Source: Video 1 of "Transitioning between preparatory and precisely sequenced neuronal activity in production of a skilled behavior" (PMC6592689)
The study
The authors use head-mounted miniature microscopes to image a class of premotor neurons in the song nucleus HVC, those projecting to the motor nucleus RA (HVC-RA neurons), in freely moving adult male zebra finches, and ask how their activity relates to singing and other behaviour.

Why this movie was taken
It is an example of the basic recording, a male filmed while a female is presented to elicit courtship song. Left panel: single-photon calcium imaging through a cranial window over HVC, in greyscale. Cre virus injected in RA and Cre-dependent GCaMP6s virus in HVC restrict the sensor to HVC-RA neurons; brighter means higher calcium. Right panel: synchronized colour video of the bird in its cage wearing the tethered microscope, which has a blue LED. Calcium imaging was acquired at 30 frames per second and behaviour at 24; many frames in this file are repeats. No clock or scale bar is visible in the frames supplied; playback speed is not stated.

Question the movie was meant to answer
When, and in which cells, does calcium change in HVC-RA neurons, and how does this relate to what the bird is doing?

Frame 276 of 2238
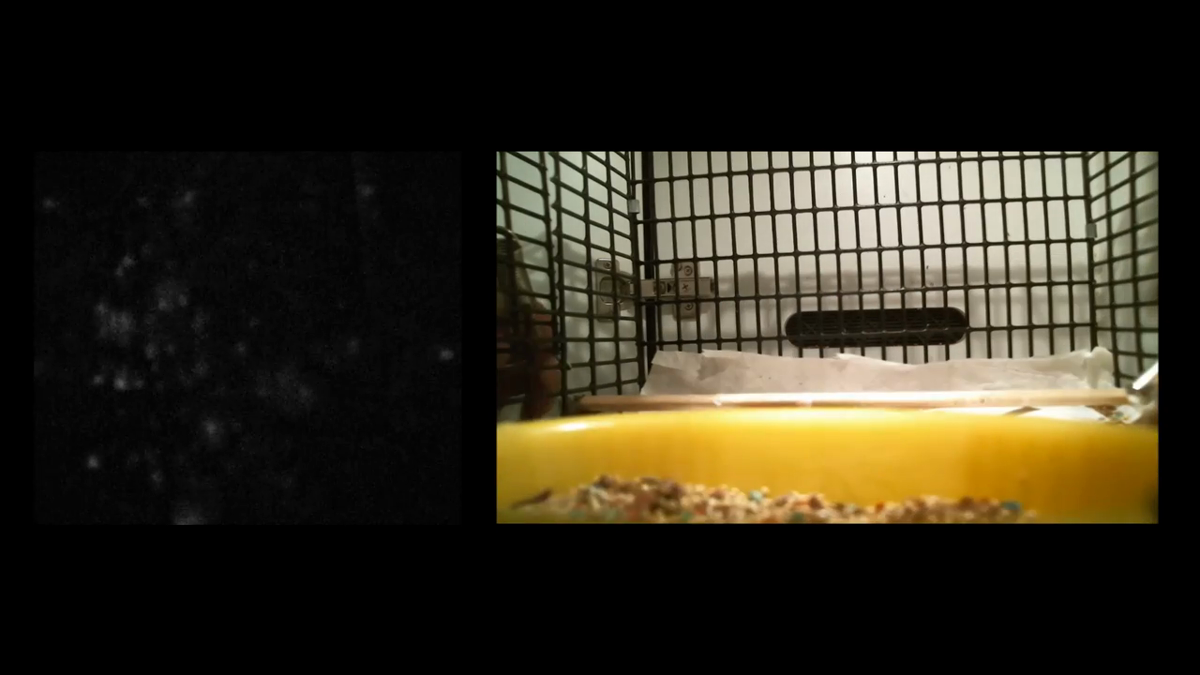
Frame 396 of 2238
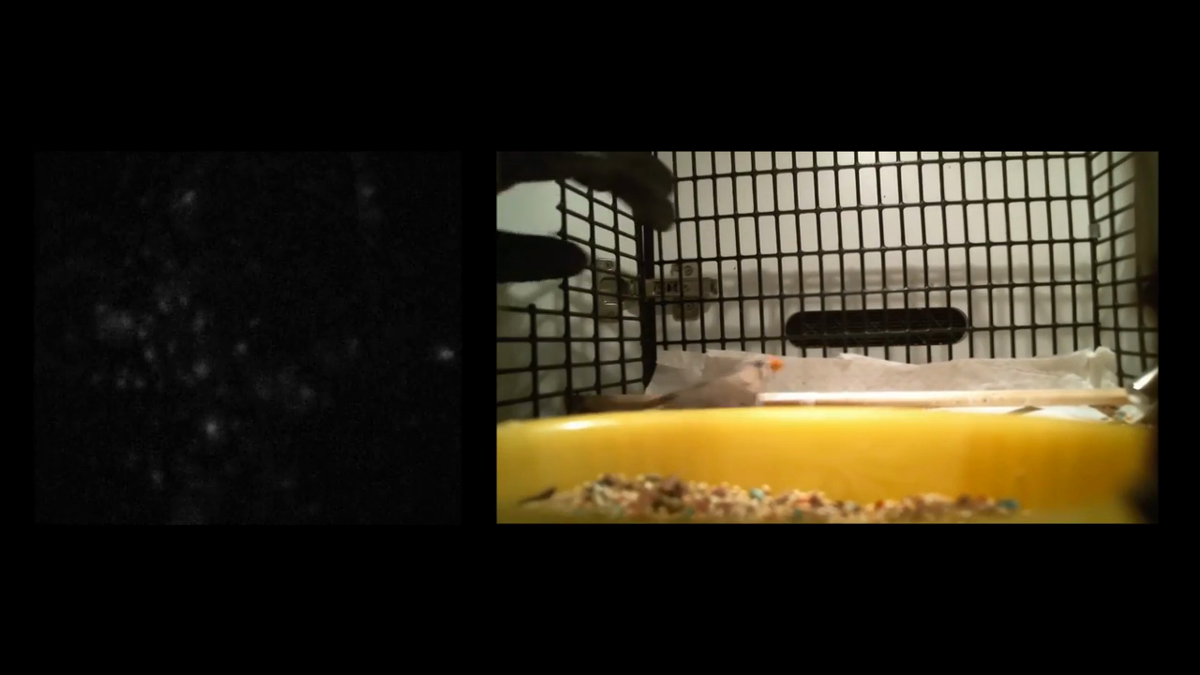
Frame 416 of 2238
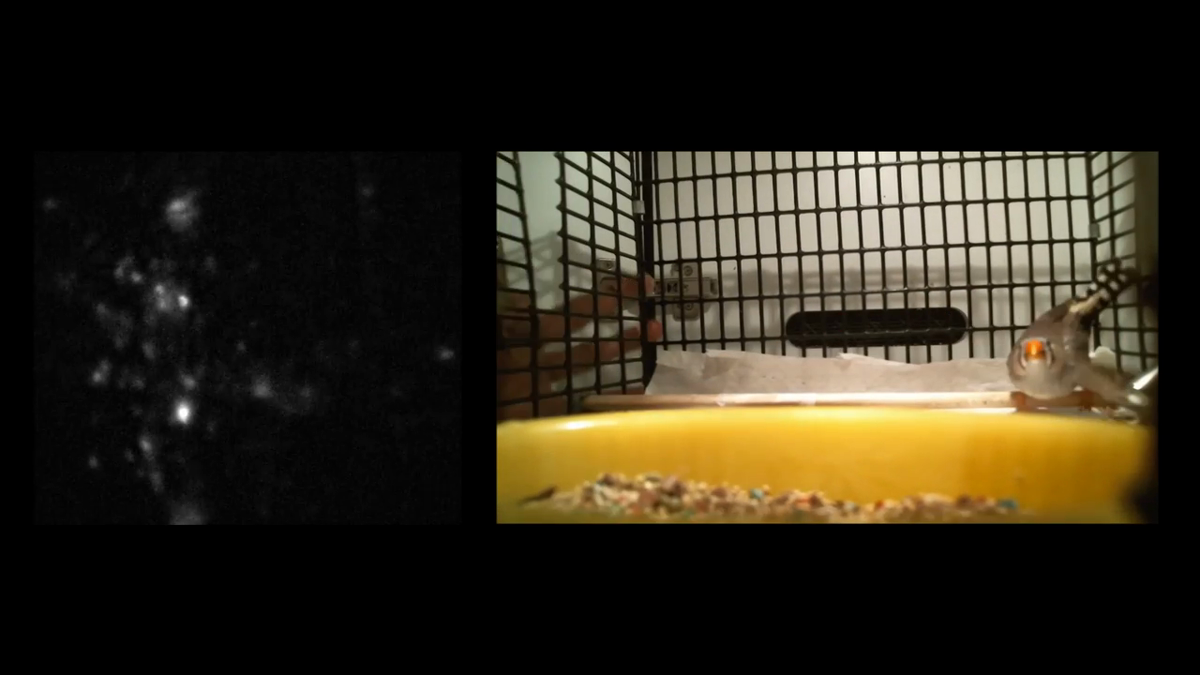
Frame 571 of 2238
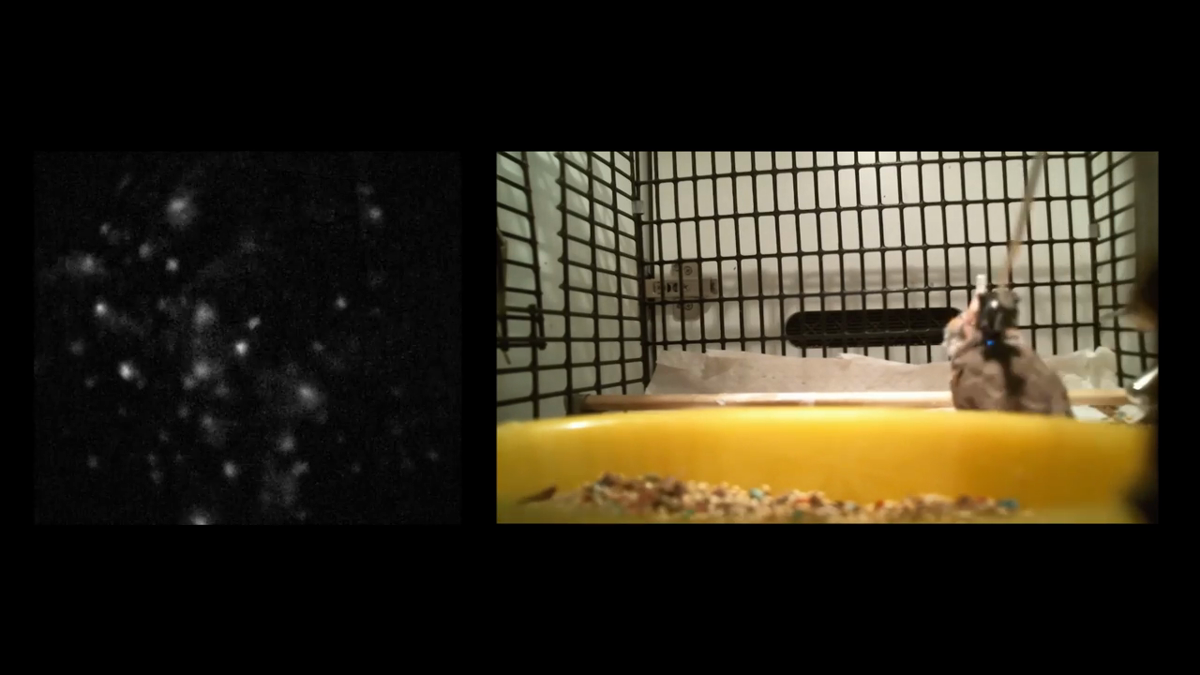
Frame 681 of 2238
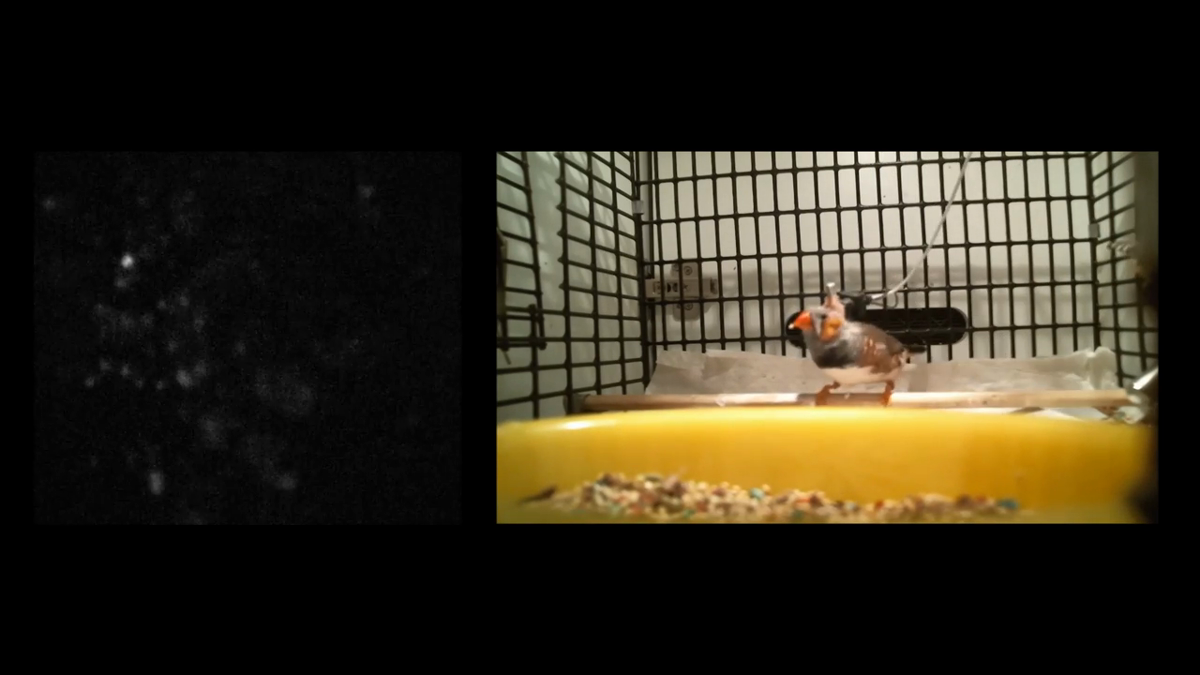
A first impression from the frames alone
Clustered HVC-RA activity flanks the rhythmic, song-like phase on both sides. Seen: many cluster somata brighten after the probable female enters (416, 448). They give way to scattered cells that flash about every 25 frames (511-575), and a clustered set lights again when the rhythm stops (639) before fading. Notes: 13 of 16 somata that rose afterwards had also risen before. Known: HVC-RA cells are usually described as firing sparse bursts locked to the song motif. Inference: some of these premotor cells may be active around song rather than within its repeats, as preparation, introductory notes, calls or bout ending. The frames are silent, so song is inferred from the rhythm and from his facing her.

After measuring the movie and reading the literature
Song neurons active before and after song
Brain cells that drive a finch's song light up strongly in the seconds before he sings and, much less certainly in this one film, just after he stops, which is the central published finding of the paper it comes from.

What cannot be tested here comes first. The film is silent, holds one song phrase, and has no trial in which the female appears and no song follows. Whether the flanking activity prepares for song, reacts to the female or accompanies calls must be taken from the paper.

A male sits quietly and a female is put into the cage. Within a second or two his premotor cells light up: 53 of 102 spots rise, where no later quiet window of that length exceeds 25. From about frame 470 to 596, 28 spots fit a repeat of 25-26 frames, each at its own phase, as in a repeated motif. The 'before' half of the first reader's observation therefore stands.

The 'after' half is weaker. Counted from the published song end, 22 spots rise, which 1.1% of quiet windows match. Counted a quarter of a second later, 15 do, which 9.7% match. The excess is a short burst on the song's last moment. The cells are not confined to the left-hand cluster, and 11 of 16 spots lit near frame 639 were already fading. The count that 13 of 16 'after' cells had also fired 'before' did not hold: 7 of 15, with 7.8 expected. Cells active only outside song are a minority, 20 of 53 before and 7 of 15 after. My sorting of cells from this single trial agrees poorly with the paper's classes.

Song is not only inferred. The paper's cell map of bird O262 fits this field (51 of 68 cells within 6 pixels, at most 15 for mirrored maps), and its event-rate plot for trial 135632 peaks when mine does. There, song onset, introductory notes included, follows the early peak by 1.32 s. Five motifs in 4.16 s agree with the rhythm seen.

The paper's abstract states that neurons 'bookend' singing sequences, in 30 of 30 phrases from six birds. It reports no cells responding solely to the female, and no link to introductory-note number. Later work builds these cells into a model of song initiation.

One side observation is not in the text I read. Cells that fired first at the female's entry dominate three later population events (10 of 15, 6 of 12, 9 of 13), but not three others on an unbiased grid (2 of 7, 1 of 7, 0 of 6). He may simply be calling, since such cells can fire for calls too.

Verdict: strong before song, uncertain after it in this movie, overstated on cluster and overlap, and already the source paper's main result.

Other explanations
1. Response to the female's entry (10-15% as main cause of the early burst). For: onset coincides with her entry, and this movie has no trial that separates the two. Against, from the paper: no cells responded solely to the female in non-singing trials, and peri-song activity occurred in undirected song in one bird.
2. Calls or introductory notes (10-15%). For: 6 of 10 HVC premotor neurons tested fired for calls and song; the Fig 2a trial shows sounds shortly before song in its enlarged spectrogram. Against: onset definition includes introductory notes, 96.2% of pre-song events lead vocal onset by over 100 ms, no correlation with their number. A call at her entry is not excluded.
3. Movement (under 5%). Shift at most 0.6 px; take-off at 256-290 recruits 5 spots.
4. For the after side: the last motif itself plus decay and ordinary background activity (about 35%). For: excess fades once counting starts at 601; 11 of 16 lit spots were falling. Against: 22 spots from 593, reached in 1.1% of quiet windows, and the pooled published post-song rise.
5. Optical overlap between neighbours (contributes). Dropping close spots left results unchanged, but spots nearest the paper's 'peri-song' ROIs rose in song in 47% and 'song' ROIs rose before song in 83% (5 of 6), so my single-trial classes match the paper's poorly.

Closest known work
PMC6592689 (source, opened): same field, very likely same trial, same claim. Nothing of the submitted claim is left as new. Differs: pooled overlap of pre and post cells is 41.6% of active cells there; here it is at chance in one phrase, which does not contradict it.
PMC12247668 (opened, passages): uses the source's peri-song HVC-RA neurons in a model to start and restart motifs; no new recording of the flanks in what I read.
PMC6954284 (opened, passages): 6 of 10 HVC premotor cells fired for both calls and song; calls, not the silent pre-song period.
PMC7406282 (abstract; word search found no matching passage): HVC premotor activity for calls.
PMC4454690 (abstract only): HVC activity correlated over about 100 micrometres.

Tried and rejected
Pre/post overlap above chance: not found with onsets after 593 or later. A left cluster after song: not found. After-song activity clear of the offset: not established from 601 on. Motion as cause: rejected. Peri- and song-only spots separated along x: not significant (p=0.13). Reproducing the paper's classes from one trial: poor. Audio alignment: impossible; timing was tied to the published plot.

